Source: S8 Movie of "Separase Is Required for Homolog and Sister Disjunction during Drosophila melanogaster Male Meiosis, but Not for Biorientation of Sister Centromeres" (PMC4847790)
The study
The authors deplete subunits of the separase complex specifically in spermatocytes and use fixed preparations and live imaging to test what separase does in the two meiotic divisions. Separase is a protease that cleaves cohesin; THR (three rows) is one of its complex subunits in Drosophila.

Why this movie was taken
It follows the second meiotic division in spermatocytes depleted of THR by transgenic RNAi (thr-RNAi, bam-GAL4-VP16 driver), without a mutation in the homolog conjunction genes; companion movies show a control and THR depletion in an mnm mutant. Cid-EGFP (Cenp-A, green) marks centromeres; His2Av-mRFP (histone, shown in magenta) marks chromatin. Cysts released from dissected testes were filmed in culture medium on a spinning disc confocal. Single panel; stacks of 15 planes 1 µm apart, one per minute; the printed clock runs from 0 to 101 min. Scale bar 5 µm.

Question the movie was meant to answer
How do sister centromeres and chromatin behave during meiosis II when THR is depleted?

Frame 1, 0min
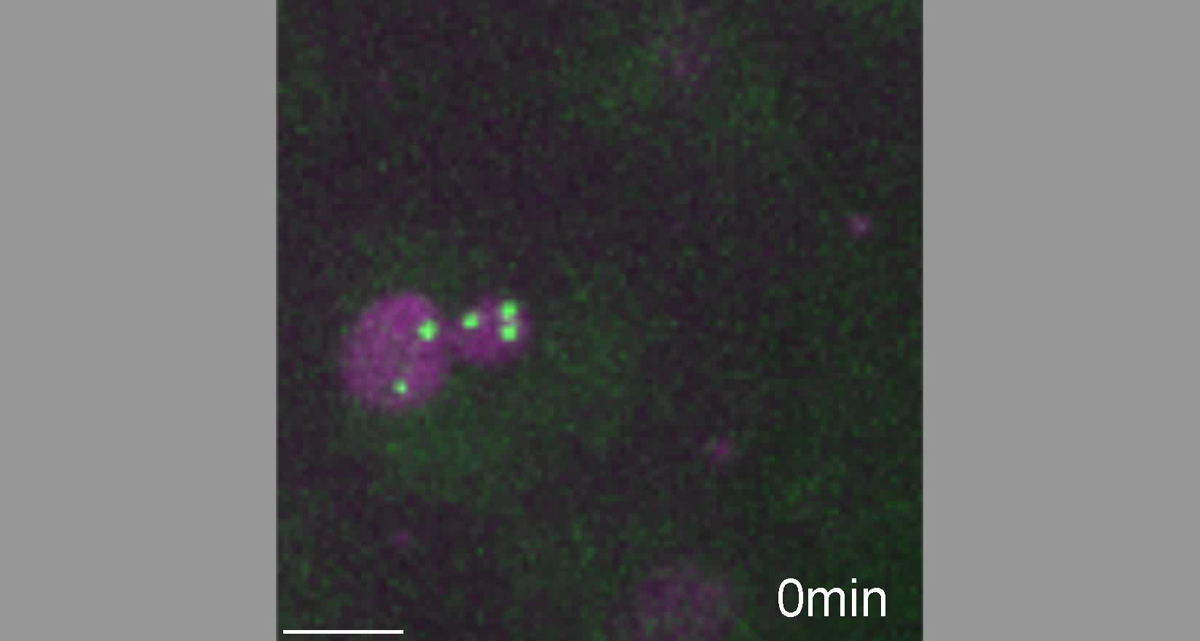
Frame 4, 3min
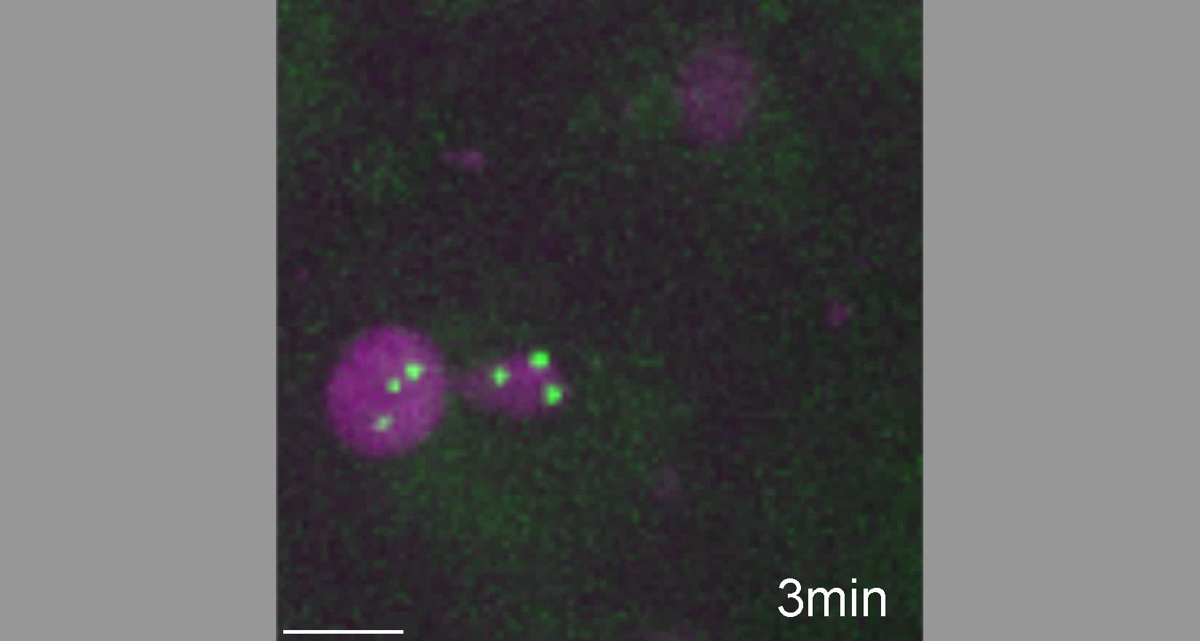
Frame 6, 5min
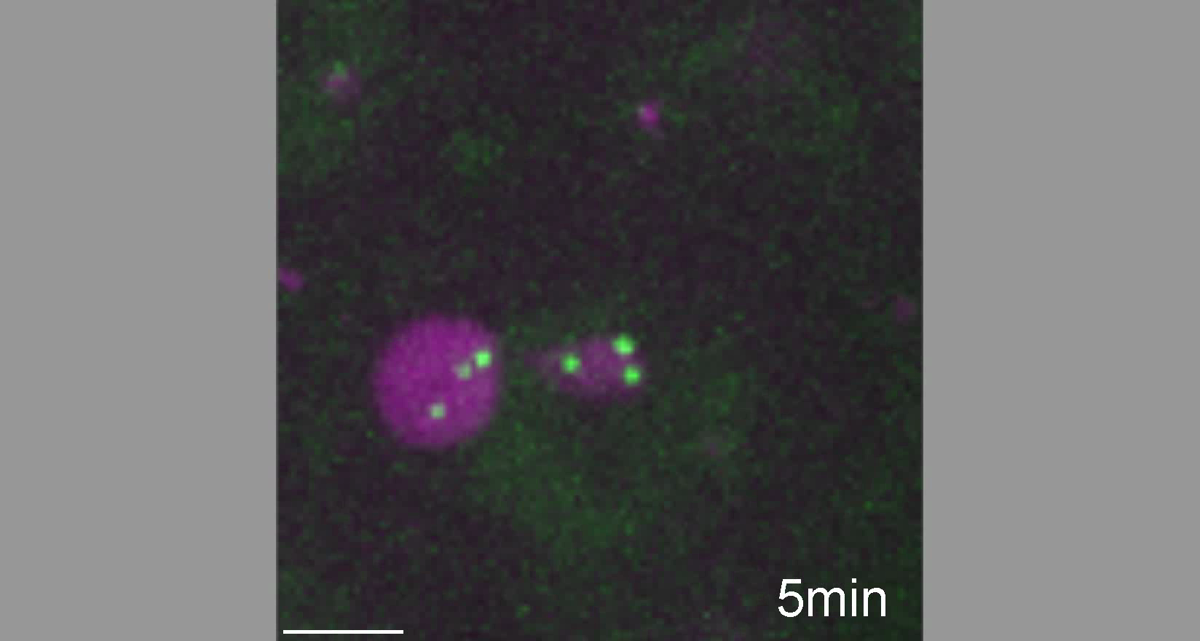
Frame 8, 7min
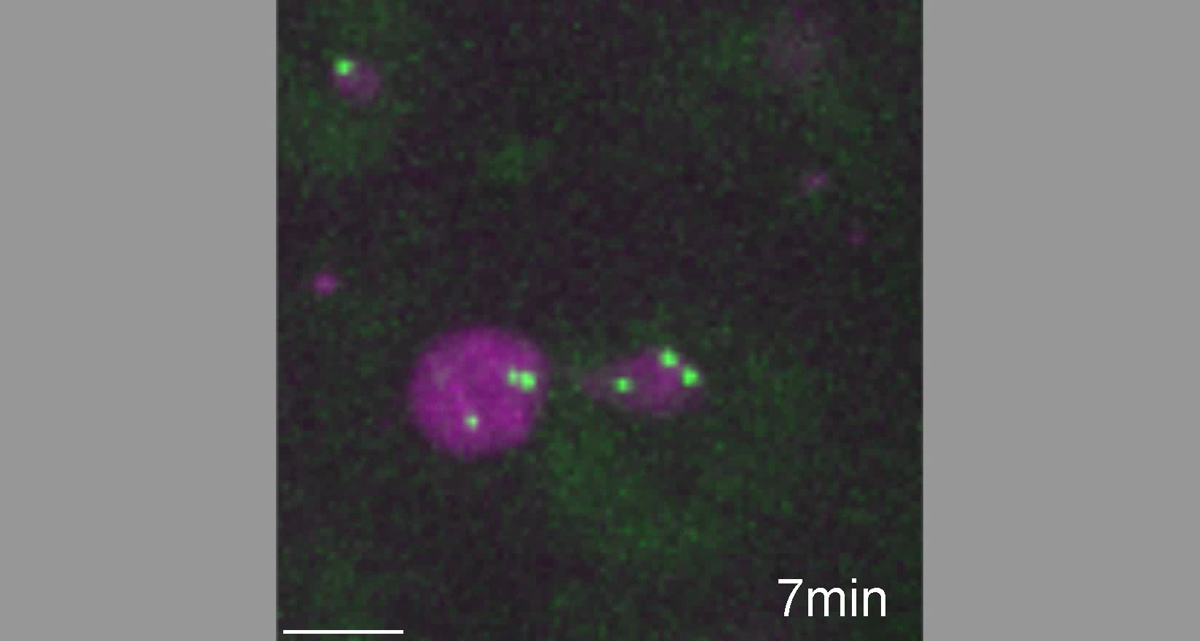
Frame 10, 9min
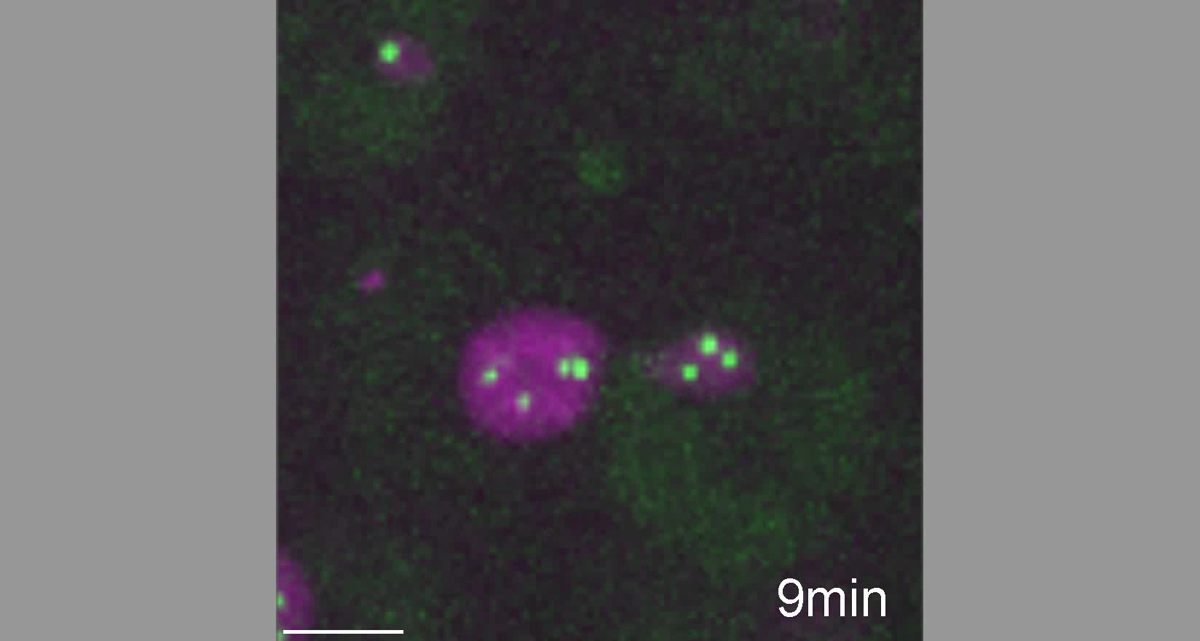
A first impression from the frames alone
Eight centromere sites before and eight after: 5+3, then 6+2, finally 3+3+2, suggesting a delayed reductional division of three bivalents with one left out. Seen: the spot counts total eight in interkinesis and prometaphase, rise near exit, and return to three per nucleus plus two outside. Eight equals the sister pairs of a whole primary spermatocyte, and a fly has four bivalents. Three sites to each nucleus plus one stranded pair is what three bivalents dividing homolog from homolog, with a fourth stranded, would give. If so, meiosis II here belatedly performs meiosis I's job while sisters re-associate. The count is seen; the identity of the spots is inferred, because tracking fails between about 56 and 72 min.

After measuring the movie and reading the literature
Eight centromere sites unequally shared, then divided three-three-two
In one fly sperm-precursor cell lacking separase function, the eight paired centromere sites left by a failed first meiosis end the second meiosis as three, three and two; five of the six sites in the two nuclei lag toward the bridge between them, which fits an undivided mass pinched in two better than a late but proper separation of partner chromosomes.

The test that would settle the claim, chromosome-specific labelling after meiosis II, cannot be run on this movie, and tracking of homologs fails at about frames 38-72. What follows concerns one cell.

A fly spermatocyte enters meiosis with four bivalents, hence eight sister-centromere pairs. Without separase function the links between homologs are not released in meiosis I, and the furrow pinches an undivided chromatin mass. The movie opens after that failure.

The counted sites are real. From about frame 12 the large nucleus holds five sites and the small one three. At nuclear envelope breakdown one site joins the large set, making six and two. At frame 30 the six lie on three chromatin lumps, about two each, while the other two have almost no chromatin; three large bivalents plus the tiny fourth is a natural inference. After division there are three sites in each nucleus and two outside. Fig 4A of the paper shows this cell and sequence, and its legend explains the moving site as a retracted bridge between homologs.

The interpretation, that meiosis II belatedly does meiosis I's work, is not supported. If kinetochores had drawn homologs apart, centromeres should lead the chromatin. In control anaphase II nearly all do (7 of 8, then all detected sites, frames 48-52). Here one of six does at each frame tested from 77 to 90. At frame 75 two dots straddle the neck, then both join the upper nucleus. This fits a stretched mass divided by constriction, and the paper's account of sisters that biorient, fail to part and coalesce.

Some measurements cut the other way. At frame 72 two of three upper peaks lay beyond their centroid. In the failed meiosis I movie, where homologs had bioriented, most sites lead at frames 36-42 (4 of 7 to 7 of 10) but only 2-3 of 5-6 at frames 48-50, so late lagging does not rule out earlier pulling. Four dots stacked along the axis at frame 60 also allow homolog tension.

The 3+3 number is weak evidence either way: independent sorting gives it in 31% of cells and, given 3+3, one from each pair in 40%. Spot brightness cannot count centromeres; only one final site is seen to be double.

The legend's outline excludes the distant pair from this cell; I could not confirm a boundary in pixels. A useful next test is chromosome-specific labelling in spermatids of non-cleavable UNO males (PMC7529252). Verdict: observation confirmed and already in the figure; delayed reductional division not supported.

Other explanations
1. Delayed reductional division, homologs pulled to opposite poles by kinetochores. For: 3+3 in 1 of 1 cell; one final site is seen to be double; three two-site lumps; stacked dots at frame 60; frame 72 positions; S6 lagging after biorientation. Against: 1 of 6 sites poleward at frames 77-90, unlike control anaphase II; homolog links are separase-dependent and SNM persists; sisters had bioriented. About 0.12.
2. Equational outcome, each final site made of two single centromeres from two homologs. For: dots overlap at frames 60-72 and are not chromosome-labelled. Against: a sister-sized pair is seen in the upper nucleus at frames 70-74; the paper reports failed sister separation. About 0.05.
3. Overlap or focus giving a false total of eight. Early under-counting is real, but three + three + two is steady for about 20 min. About 0.03.
Separate question: did each nucleus happen to get one homolog of each bivalent? By chance 0.4 given 3+3. Cannot be told from this movie.

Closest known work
Nearest: PMC4847790 (source, opened): same cell, same counts in Fig 4A. What remains as new is only the reductional reading (unsupported) and my lagging-position measurement in one cell.
PMC7529252 (opened, passages): non-cleavable UNO blocks bivalent separation in meiosis I. Same: unsplit bivalents. Differs: separase stays active; the passages I read do not describe meiosis II of those bivalents.
PMC8629431 (opened, passages): mouse oocytes; separase needed to turn co-oriented into bioriented kinetochores; pattern built into chromosomes. Related question, chiasmate system.
PMC7529219 (opened, passages): commentary on separase-cleaved homolog links; no meiosis II bivalent data in what I read.
PMC5957430 and PMC4190664 (abstracts only): normal kinetochore tracking in fly males; inverted meiosis in holocentric plants.

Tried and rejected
Cid intensity per site as a test for one versus two centromeres: peaks near the 8-bit ceiling, control post-meiotic sites overlap. Linking final sites to prometaphase lumps: lost to overlap at about frames 38-72. Counting neighbouring cells: partly out of field. Lagging as a discriminator against failed meiosis I: only partial, since S6 falls to 2-3 of 5-6 poleward at frames 48-50, and the neck finder placed the S6 halves unevenly (9-21% of chromatin in one half). A first version in S8 included the distant pair and was redone with sites restricted to chromatin. Anaphase frames 62-71 were not scored by position because dots overlap.

